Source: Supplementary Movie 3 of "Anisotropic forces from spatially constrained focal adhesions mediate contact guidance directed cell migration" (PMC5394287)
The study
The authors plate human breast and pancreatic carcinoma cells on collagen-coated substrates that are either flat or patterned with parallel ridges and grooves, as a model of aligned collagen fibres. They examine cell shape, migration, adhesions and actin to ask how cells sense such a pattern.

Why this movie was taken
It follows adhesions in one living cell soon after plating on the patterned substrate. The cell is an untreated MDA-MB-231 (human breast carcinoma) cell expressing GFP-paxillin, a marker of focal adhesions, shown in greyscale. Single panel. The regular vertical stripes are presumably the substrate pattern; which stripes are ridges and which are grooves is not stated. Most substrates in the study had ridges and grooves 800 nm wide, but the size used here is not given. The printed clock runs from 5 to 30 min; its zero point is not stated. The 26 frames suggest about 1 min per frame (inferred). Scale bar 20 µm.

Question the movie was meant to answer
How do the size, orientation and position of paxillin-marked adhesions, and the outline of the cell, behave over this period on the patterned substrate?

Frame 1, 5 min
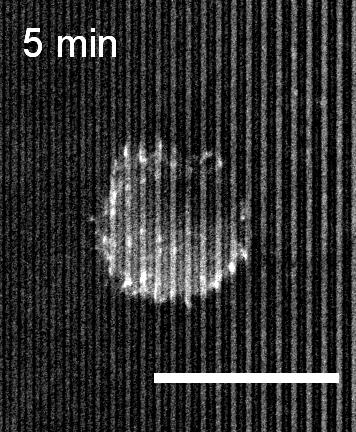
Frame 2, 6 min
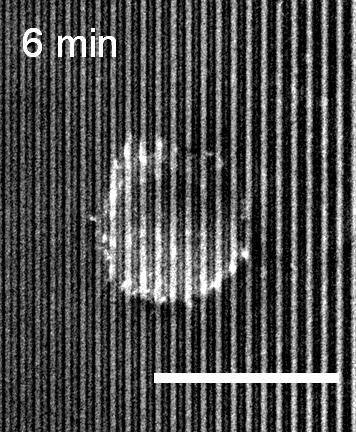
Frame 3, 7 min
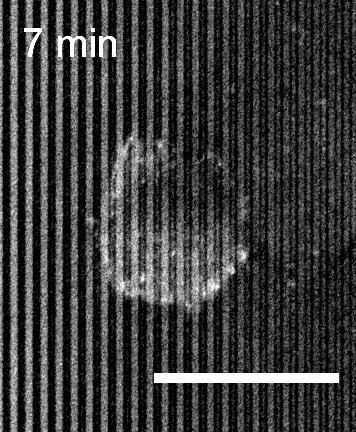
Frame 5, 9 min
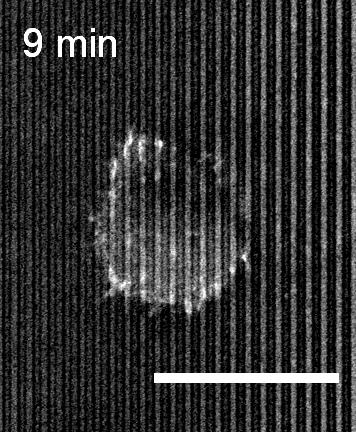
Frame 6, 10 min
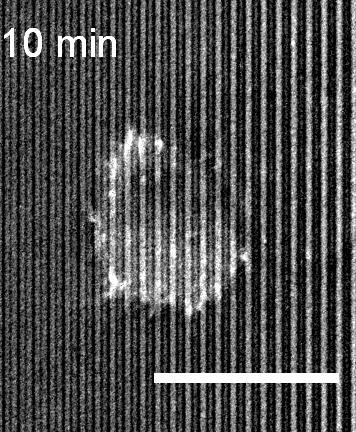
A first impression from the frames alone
The diffuse paxillin signal appears to switch ends as the cell elongates. At 5-13 min the haze fills the dense-end half, while the sparse-end half is largely dark. By about 22-30 min the dense-end haze is mostly gone, but a fan of haze with fine streaks persists behind the sparse tip, separated from the rest by a dark zone. This corrects my summary, which said the diffuse signal was almost gone everywhere. Uniform bleaching cannot reverse a regional ratio. Inference: the thin, closely attached lamella may have moved to the sparse end as the cell body or nucleus shifted, or soluble and weakly bound paxillin followed a late polarity switch. Focal tilt along the cell axis is the main alternative, but the late contrast persists through several stripe states.

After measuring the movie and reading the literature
Paxillin haze fades faster at one cell end
In one freshly plated breast cancer cell stretching along microscopic ridges, the diffuse glow of an adhesion protein fades at both ends but almost vanishes from the end that was first brighter, so the other, advancing tip ends up brighter without having clearly gained any.

One cell shows this, and tests of cause could not be run: there is no volume marker, nuclear label, z-stack or second early-spreading MDA-MB-231 cell. The paper's two other paxillin movies I opened do not reverse (0 of 2): Movie 4 stays near balance (1.0 to 0.87) and Movie 2 drifts from 1.2 to 1.6 towards its extending end.

A change in which end is brighter is nevertheless visible. I subtracted the stripes, aligned frames on persistent adhesions and masked puncta. Comparing a box that follows the sparse tip with the core of the dense half, the core is brighter in 6 of 6 frames at 5-10 min and the tip in 13 of 13 at 18-30 min; between them the order varies. At 26-30 min the tip exceeds the core by 5 to 16.5 background SD in 5 of 5 frames.

Two parts of the original wording do not survive. The sparse end was not largely dark behind its margin: the tip-following ratio was already 0.52-0.84 at 5-10 min. My earlier fixed box gave 0.04-0.19 because it lay partly outside the cell. And haze did not switch ends. Against two reference adhesions the core falls to background, while the tip also falls, to about a half or a third. The outermost dense-end haze persists longer than the core, matching the fan until about 21 min.

Uniform bleaching cannot change a within-frame ratio. Gross focal tilt is unlikely, because adhesions in and beside the dense half keep their average contrast (61 to 53 and 87 to 82). But the right-hand adhesion fades, 135 to 54, so a modest focal change remains possible. Ridge and groove columns, two zero references and opposite stripe states agree.

Movement of the cell body along the axis is not supported: the dark zone stays within about 2 um while the tip advances about 5 um. I infer that the dark zone is nucleus or thick body, as similar voids appear in the other movies. The simplest reading is that the bright half thins or empties as the cell spreads, while a new lamella behind the tip keeps some cytoplasm. Area only doubles (Supplementary Fig. 2e), so even dilution is not enough; local thinning and release of bound paxillin cannot be separated.

All main figures and Supplementary Figs 2 and 3 were viewed; none plots diffuse paxillin. The nearest opened paper, PMC7463699, reports mass and nuclear redistribution in spreading fibroblasts. What remains new is a small, one-cell detail.

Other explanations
1. Regional release of weakly bound paxillin or a polarity change: about 15%. For: core loss exceeds area dilution. Against: both ends extend outward, no gain at the tip, no volume marker.
2. Focal change: about 10%. Against gross tilt: centre and left adhesions keep mean contrast and stripe amplitude outside the cell varies at most about 25% along y. For: the right-hand adhesion fades, and a small height change could remove haze from a thick body yet leave thin adhesions sharp.
3. Stripe subtraction or display artefact: about 5%. Against: ridge/groove, two zeros and opposite stripe states agree. Uniform bleaching alone cannot alter a within-frame ratio, but it can contribute to the loss at both ends.
4. Cell body or nucleus moving along the axis (reader's first inference): about 5%. Against: dark zone y within about 2 um while the tip moves about 5 um. Sideways motion is untested, as x tracking was unreliable.

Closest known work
Nearest opened paper: PMC7463699 (passages). Spreading Rat2 fibroblasts redistribute dry mass and the nucleus while forming a front and rear. Same: material redistributes within a spreading cell. Different: quantitative phase, flat substrate, no paxillin haze. Left as new: only the timing and unequal loss of paxillin haze in one carcinoma cell on ridges.
PMC2995739 (opened, passages): fibroblasts on nanogrooves, fixed vinculin/actin at 30 min and 2 h, phase-contrast movies; no live paxillin haze.
Not opened, abstract openings only: PMC3460167 (GFP-paxillin joining adhesions after ATP) and PMC4895192 (paxillin nuclear transport).
Seven searches of the open PMC subset returned no title or opening describing the pattern; that is a limited search.

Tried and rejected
Claims dropped: a near-dark sparse end at the start (fixed box partly outside the cell; tip-following box gives 0.52-0.84); tip haze 'mostly lasting' (it falls 2- to 3-fold against reference adhesions); a tenfold loss from integrated signal 819 to 76 vs 147 to 109, which includes puncta and varying display gain and is kept only as rough support. Raw intensities, raw-ratio Spearman, sideways dark-zone tracking and late dense-edge tracking were not usable. Uniform bleaching, stripe state and gross focal tilt do not by themselves explain the reversal; a small focal-height change remains open.

